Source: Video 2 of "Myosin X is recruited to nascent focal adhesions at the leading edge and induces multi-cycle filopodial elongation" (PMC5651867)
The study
The authors use multi-colour total internal reflection fluorescence microscopy (TIRFM), which lights only the part of the cell close to the glass, to follow myosin X together with actin and actin-regulating proteins in COS7 cells (African green monkey kidney) that overexpress myosin X. Filopodia are thin, finger-like projections from the cell edge.

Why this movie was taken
It is one of a set pairing myosin X with a second protein during filopodia formation. Here a living COS7 cell on collagen-coated glass co-expresses EGFP-myosin X (green) and mCherry-Arp2/3 (red; mCherry fused to the Arp3 subunit of the Arp2/3 complex, an actin filament nucleator). The channel colours are inferred from the fluorophores. Single merged panel, a small crop (29 by 64 pixels); 201 frames, about 1.5 s apart, printed clock 0 to 300 s. Imaged at room temperature, about 25 °C. No scale bar seen in the frames shown; pixel size not stated.

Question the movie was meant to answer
Where and when do the myosin X and Arp2/3 signals appear, change and move, relative to each other and to any filopodium that forms?

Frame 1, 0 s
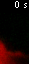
The edge of a COS7 cell lies on collagen here, where the plasma membrane is pushed outward by actin filaments growing with their barbed ends toward it. The Arp2/3 complex, once activated at the membrane by WAVE or N-WASP family proteins, starts new filaments as branches on older ones, building the dendritic mesh of a lamellipodium. Myosin X is a motor that walks toward barbed ends, favours bundled actin, and binds PIP3 lipids and integrins through its tail; in other cells it gathers at the edge and rides at filopodial tips. A filopodium needs parallel, bundled filaments, so the experiment asks whether Arp2/3 marks the site before myosin X collects, and whether either follows the protrusion outward.

At 0 s the cell shows an Arp2/3-rich edge and no filopodium. Arp3 is strongest in one protruding lobe and continues as a weaker, slightly edge-enriched band along the neighbouring margin, probably branched lamellipodial actin, although a soluble pool or closer contact with the glass could also raise the signal. Myosin X is barely above background, with no distinct cluster, so any motor present is probably sparse or diffuse. Actin itself is unlabelled, so its architecture must be inferred.

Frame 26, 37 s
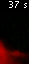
The cell keeps a branched-actin margin and has not yet begun a filopodium. Arp3 persists along the edge through all 37 s, but its distribution changes. By the end, part of the weaker band beside the lobe has gathered into a more compact, slightly brighter patch at the membrane, while the flank of the lobe has drawn back a little. This fits a lamellipodial network that is continually renewed: Arp2/3 is recruited where activators are engaged at the membrane, then released as the network ages and disassembles. The patch is probably a local rise in branch nucleation, though a small ruffle or tighter contact with the glass could also brighten it.

Myosin X does not form a lasting cluster. A faint hint of it at the far end of the Arp3 band around 18 to 25 s does not persist and is close to noise. So far, Arp2/3 enrichment is present without detectable myosin X accumulation; whether this patch becomes a filopodial base is still open.

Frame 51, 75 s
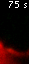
The cell has moved its site of Arp2/3 enrichment along the membrane and strengthened it, still without extending a filopodium. The Arp3 patch beside the lobe stretches out along the edge by 57 s, then becomes brightest closer to the lobe, and by 75 s forms a compact, brighter focus at a slightly bulging margin. Activation of Arp2/3 is probably spreading sideways, with new branches nucleated on one side while the older network disassembles on the other; sideways drift of a small ruffle could look similar. Meanwhile the lobe's flank narrows, and Arp3 rises at the far end of the margin, so the edge is being remodelled unevenly.

Myosin X has begun to gather at the same place. From about 58 to 60 s a weak signal, roughly three times the largest background fluctuations, stays over the patch and shifts with it toward the lobe. It is not spill-over from Arp3, because the equally Arp3-rich lobe shows almost no myosin X. It is too diffuse to call a cluster, but it is already present before Arp3 brightens sharply after about 67 s. A weaker Arp3 band was therefore there first, while the strengthening of this focus and the first motor recruitment overlap in time.

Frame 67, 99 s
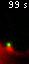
The cell is now starting a filopodium at the Arp2/3 focus, and myosin X and Arp2/3 are separating into tip and base. Arp3 climbs close to its peak by about 82 s, while the weak myosin X already lying over the focus roughly doubles and tightens toward its outer edge. By 91 s the margin has bulged into a small cone with myosin X at its apex. Accumulation then speeds up: within about 8 s myosin X rises some fourfold into a compact, bright punctum just beyond the Arp3 patch, which stays behind as a broad base.

Both proteins were at the site early, but Arp3 neared its maximum before the motor cluster formed. Probably, branched filaments supply barbed ends that converge into a nascent bundle, as in a reconstituted system where bundles emerge from Arp2/3 networks (PMC2538570), and myosin X collects there by walking and by capture at the membrane. Arp2/3 would stay with the branched network at the root. Closer contact with the glass could brighten the tip, but would not readily explain a gain in myosin X without Arp3. The neighbouring lobe dims and draws back, so protrusive activity is becoming more focused here.

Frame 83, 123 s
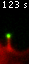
The cell is now extending a true filopodium: the cone has drawn out into a slender shaft, with myosin X riding at its tip throughout. The tip advances fairly steadily, with no visible pause, and its myosin X punctum brightens until about 115 s, then roughly holds. Probably the bundled filaments elongate at barbed ends beneath the tip membrane, helped by formins or Ena/VASP (not labelled here), while myosin X keeps pace by walking and membrane binding.

Most Arp3 stays behind. Its broad patch narrows into a wedge by 111 s, then tapers into the shaft, and by 123 s the root is dimmer. This refines the earlier picture of a base that simply stays behind: weaker Arp3 signal also enters the shaft, and by 120 to 123 s it no longer fades steadily outward but evens out, with a slight rise under the myosin X. It could be soluble complex filling the protrusion and a wider tip, or remnants of branched network carried out with it. The dimming root suggests that nucleation is declining as elongation takes over, though bleaching or lifting from the glass could contribute.

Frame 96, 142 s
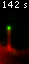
The filopodium keeps elongating and its shaft nearly doubles in length, so the bundle is still adding actin faster than it is lost to retrograde flow. The tip advances throughout, with a quicker step around 132 to 136 s. Myosin X stays at the apex, but from about 136 s its punctum becomes smaller and dimmer. Some motor may be detaching or dropping rearward, as a faint mixed tint just behind the tip at 142 s hints, although the tip lifting from the glass would also dim it.

Arp3 is mostly at the root, but a small share travels with the tip: from about 126 to 133 s the end of the shaft carries somewhat more Arp3 than the stretch behind it, before the two even out by 142 s. This may be complex pooled in a wider tip or a piece of branched network carried outward; in spreading fibroblasts Arp2/3 puncta do occur within filopodia (PMC2639383). The root extends as a ridge along the adjoining margin, so the dimming at 123 s was not the start of a steady decline in nucleation. At the ridge's far end, faint myosin X overlaps Arp3 from 136 s, possibly a second accumulation site, though not yet a cluster.

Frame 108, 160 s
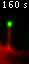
The filopodium is still elongating, but more slowly: the tip advances quickly until about 148 s, then in progressively smaller steps. Actin assembly at the tip is probably falling toward the rate of retrograde flow, perhaps through less monomer supply, higher membrane load or partial capping; without labelled actin these cannot be separated.

Myosin X stays at the apex, and from about 154 s its punctum grows larger and brighter, reversing the earlier dimming, so that loss was temporary. As growth slows, motors walking up the bundle may catch up and accumulate, which would fit the fading mixed tint behind the tip, though the tip settling closer to the glass would also brighten it. More motor therefore does not mean faster extension here.

Arp3 is no more than slightly raised at the tip, and by 160 s it is no stronger there than in the shaft even though myosin X has brightened. It stays weak along the shaft and concentrated at the root, while the adjoining ridge dims somewhat by 160 s. The possible second myosin X site there is gone by 145 s, so it was transient or noise.

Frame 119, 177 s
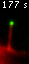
The filopodium has nearly stopped elongating: the tip gains a little length until about 166 s, then holds, while the shaft tilts sideways about its root. Assembly at the tip now probably roughly balances retrograde flow, although stalled growth with little turnover would look the same. The swing suggests that the tip is not firmly anchored to collagen; membrane fluctuations or actin movement at the root could drive it.

Myosin X remains at the apex, large and bright until about 168 s, then becoming smaller and dimmer by 174 to 177 s. This weakens my earlier idea that slower growth lets motor accumulate, since the cluster shrinks while the tip is stalled. Motor may be detaching or moving rearward, but no departing cluster is visible, and the tip lifting from the glass would also dim it.

Arp3 persists at the root and weakly along the shaft, with no excess at the tip in this interval, so the tip–base separation outlasts active extension.

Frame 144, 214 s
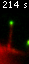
The filopodium has settled into a plateau: its tip stays almost the same distance from the root for the whole 37 s, with only slight sideways sway. This extends the earlier stall and is consistent with tip assembly balancing retrograde flow, or with little turnover; unlabelled actin cannot separate these. Myosin X stays at the apex, its punctum fluctuating around a steady level, with a brief swelling near 202 s, without a matching length change. Amount of tip motor and extension therefore remain uncoupled here.

Arp3 in the shaft is thinner and fainter from about 184 s, yet the tip keeps its Arp3 and stands out about one and a half times brighter than the shaft, beneath the myosin X. Spill-over from myosin X is an unlikely cause, because a brighter punctum around 160 to 168 s showed no such excess. The bundle may be losing leftover complex along its length while a wider tip retains some; true tip recruitment cannot be excluded. The root persists, and from 202 s Arp3 extends along the adjoining margin, probably renewed branching, with only a faint myosin X overlap.

A second myosin X punctum appears beyond this margin, faintly from about 190 s and clearly by 202 s. It is probably a neighbouring filopodium's tip swinging into the crop, but its shaft and origin are not visible.

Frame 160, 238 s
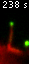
The filopodium is holding its plateau, perhaps with the first slow loss of length: its tip drifts toward the root by about 4% of its length over 24 s. Retrograde flow may now slightly exceed tip assembly, but a small tilt would look the same. The apical myosin X punctum dims, while fresh myosin X enters the shaft: a weak signal appears just above the root at about 231 s, and by 238 s it reaches and fills the middle of the shaft. This order, root first, points to motor moving toward the tip rather than leaving it, as expected for walking toward barbed ends, although it is too faint to follow as a single particle.

Arp3 intensifies along the root and adjoining ridge while it fades slightly in the cell body behind, so Arp2/3 is probably being concentrated at this margin, where bleaching alone could not brighten it. Myosin X also collects on the ridge close to the root, as a small, weak spot from about 217 s that by 229 s approaches the level the first site had at 82 s, but it does not grow into a bright cluster.

The second myosin X cluster moves further into view, bright, with a faint stalk toward the margin from about 226 s. This supports the neighbouring-filopodium reading and suggests that it sways sideways.

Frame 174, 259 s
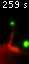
The cell is renewing Arp2/3 activity beside the standing filopodium, at what may be a second initiation site. From about 252 s, Arp3 along the adjoining ridge gathers into a shorter, thicker, brighter patch, the margin there edges outward, and the myosin X overlapping it rises in step, nearly doubling to a level like the first site's at about 91 s. Here the motor is spread along the ridge, mostly toward its outer edge, and no apical punctum or cone has formed; a ruffle or closer contact with the glass could look similar.

The filopodium holds its length, so the slow loss suspected at 238 s did not continue. Around 250 to 256 s the myosin X punctum and the outer shaft's Arp3 dim together, as if the end had lifted from the glass, and at 259 s the shaft tilts abruptly, with the myosin X punctum lying beside its end. This is probably a fast swing caught between the two channel exposures, if they were sequential, rather than motor leaving the tip; a bent tip is also possible. Faint myosin X in the shaft again appears near the root, at about 252 s, and lies further out by 258 s, consistent with renewed movement toward the tip.

The neighbouring myosin X cluster stays bright and shifts slightly further into view.

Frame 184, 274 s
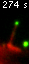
The filopodium keeps myosin X at its tip and may be starting to lengthen again, gaining about 5% over these 15 s, far more slowly than during its first growth. By 262 s the punctum again caps the shaft, now in the tilted position, and it remains there. This supports a fast swing between channel exposures at 259 s rather than motor loss; a smaller offset recurs at 271 s. That brief separation also exposed the shaft's end, where Arp3 was then weak and not clustered, so tip Arp2/3 is not a constant partner of the motor.

The ridge site has not matured. Myosin X overlaps the Arp3 ridge until about 267 s, then drops by roughly a third, while the ridge becomes slimmer and more even by 274 s, without a cone or punctum. Branched actin is probably redistributing along the margin, so Arp2/3 enrichment, even with some motor, does not appear sufficient for motor clustering here. Meanwhile, on the root's opposite side, a small Arp3 spot appears at the edge from about 264 s, with weak myosin X overlapping it from the start, possibly another initiation site.

The neighbouring tip's core has a mixed tint, which is probably Arp3 in that tip: bleed-through is unlikely, since the first filopodium's displaced punctum at 259 s showed almost none.

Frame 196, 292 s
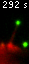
The cell is shifting Arp2/3 activity along its margin while the filopodium continues a slow second lengthening. Arp3 along the adjoining ridge becomes dimmer and more diffuse from about 280 s, while the root becomes a compact focus by 283 to 286 s, and myosin X on the ridge falls away. The ridge's branched network is therefore probably disassembling as nucleation continues at the root, and the possible initiation site there has regressed without making a filopodium.

On the root's opposite side, the small Arp3 patch strengthens at the edge. Myosin X overlaps it as a compact spot from about 276 s, fluctuating but persisting, and twice as strong as on the fading ridge by 291 s. No motor-only tip or cone has formed. This is probably an early initiation site; a ruffle or closer contact with the glass remains possible.

Myosin X stays at the filopodial tip and its punctum brightens by roughly a third, while the tip sways and advances about 4%. Motor gain and renewed growth now go together, unlike the stalls earlier. Arp3 in the shaft thins to about half by 292 s, whereas at the tip it rises, so the end stands out from the shaft; a filopodium simply settling onto the glass would not dim the shaft. Faint myosin X still appears in the shaft without a traceable particle.

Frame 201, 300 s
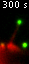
The cell is probably establishing another initiation site on the far side of the root: in the small Arp3 patch there, where compact myosin X was already present, the motor rises by about half from 294 s, and by 298 to 300 s the two form a bright mixed spot at the outer edge. This resembles the first site just before its motor cluster separated, at 91 to 93 s, and it strengthens the earlier suspicion, as the spot now exceeds the ridge's highest myosin X level and is more compact. Motors are probably collecting on converging barbed ends or at the membrane. Still, no motor-only tip or shaft has emerged when the movie ends, so a ruffle or closer contact with the glass remains possible.

The filopodium keeps its bright myosin X tip to the end and is still lengthening, gaining about 4% in these 8 s as the shaft tilts further. Tip motor is near its highest level of the movie, so renewed assembly at the tip and motor accumulation coincide here, without showing which drives the other. Arp3 is strong at the root, very weak in the shaft and again raised under the tip, so it is not confined to the base; its spread back into the ridge by 300 s suggests that branching there had not fully ceased.

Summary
The cell edge is pushed out by actin. Arp2/3 nucleates branched filaments at the membrane, and a filopodium needs some of these, or newly made filaments, to become a parallel bundle whose barbed ends myosin X can reach. At first the cell kept an Arp3-rich, shifting margin with no lasting myosin X cluster. From about 58 to 60 s weak myosin X lay over the Arp3 patch that became the filopodium's site. Arp3 neared its peak there by 82 s; myosin X marked the apex of a small cone by 91 s and was a compact punctum beyond the Arp3 patch by 99 s. The filopodium elongated until about 166 s, slowing from about 148 s, with myosin X at its tip and Arp3 concentrated at its root. It then held its length to about 259 s, with a slight dip, probably because tip assembly balanced retrograde flow, though low turnover would look the same. From 259 to 300 s it lengthened again by roughly 10 to 15% while tilting. An adjoining Arp3 ridge recruited some myosin X and regressed without forming a filopodium, while a mixed Arp3–myosin X spot across the root, seen from about 264 s, strengthened to 300 s.

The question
The movie answers this clearly for one filopodium and only partly as a general rule. A weak Arp3 band was present before detectable myosin X, but the first weak motor (from 58 to 60 s) arrived as the Arp3 focus was forming, not after it. What followed Arp3 was the motor's concentration: Arp3 was near its peak by 82 s, the bright cluster appeared by 99 s, and the two separated into tip and base. Myosin X then travelled with the tip. Most Arp3 stayed at the root, with weak signal in the shaft and a modest excess at the tip at times (about 126 to 133, 184 to 214 and 280 to 300 s), absent at 160 to 177 and 259 s. The movie does not show that Arp2/3 causes motor clustering: actin is unlabelled, nothing was perturbed, and detection limits could hide earlier myosin X. The ridge shows that Arp3 enrichment, even with some myosin X, need not lead to a filopodium.

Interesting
First, tip myosin X did not simply track growth: the punctum dimmed during extension (136 to 142 s) and brightened as growth slowed (154 to 160 s), yet it rose together with the renewed growth after 274 s. In other cells myosin X accumulates at tips during extension and larger puncta extend more slowly (PMC11527427), so motor number may follow growth without setting its rate. Confidence is moderate, since height above the glass alters TIRF brightness and the brightest punctum pixels are saturated. Pairing TIRF with widefield intensity and labelled actin or VASP would test it.

Second, from about 231 s faint myosin X in the shaft appeared near the root and then further out, suggesting resupply toward the tip before the punctum recovered. Confidence is low to moderate, as no single particle could be followed. Faster imaging of sparsely labelled myosin X would test it.

Third, one Arp3 focus made a filopodium while the ridge did not, although its myosin X briefly matched the first site's early level. A compact focus may favour filament convergence, or a bundler or membrane signal may be missing. Confidence is low, with so few sites. Imaging many foci with fascin or PIP3 reporters, plus acute CK-666, would test it.

Fourth, the filopodium swung sideways, even between exposures at 259 s, after its end had dimmed in both channels. The tip is probably weakly attached and the root acts as a pivot. Confidence is moderate for the swing and low for its cause. Simultaneous two-channel imaging with an integrin or talin label, and varied collagen density, would test it.

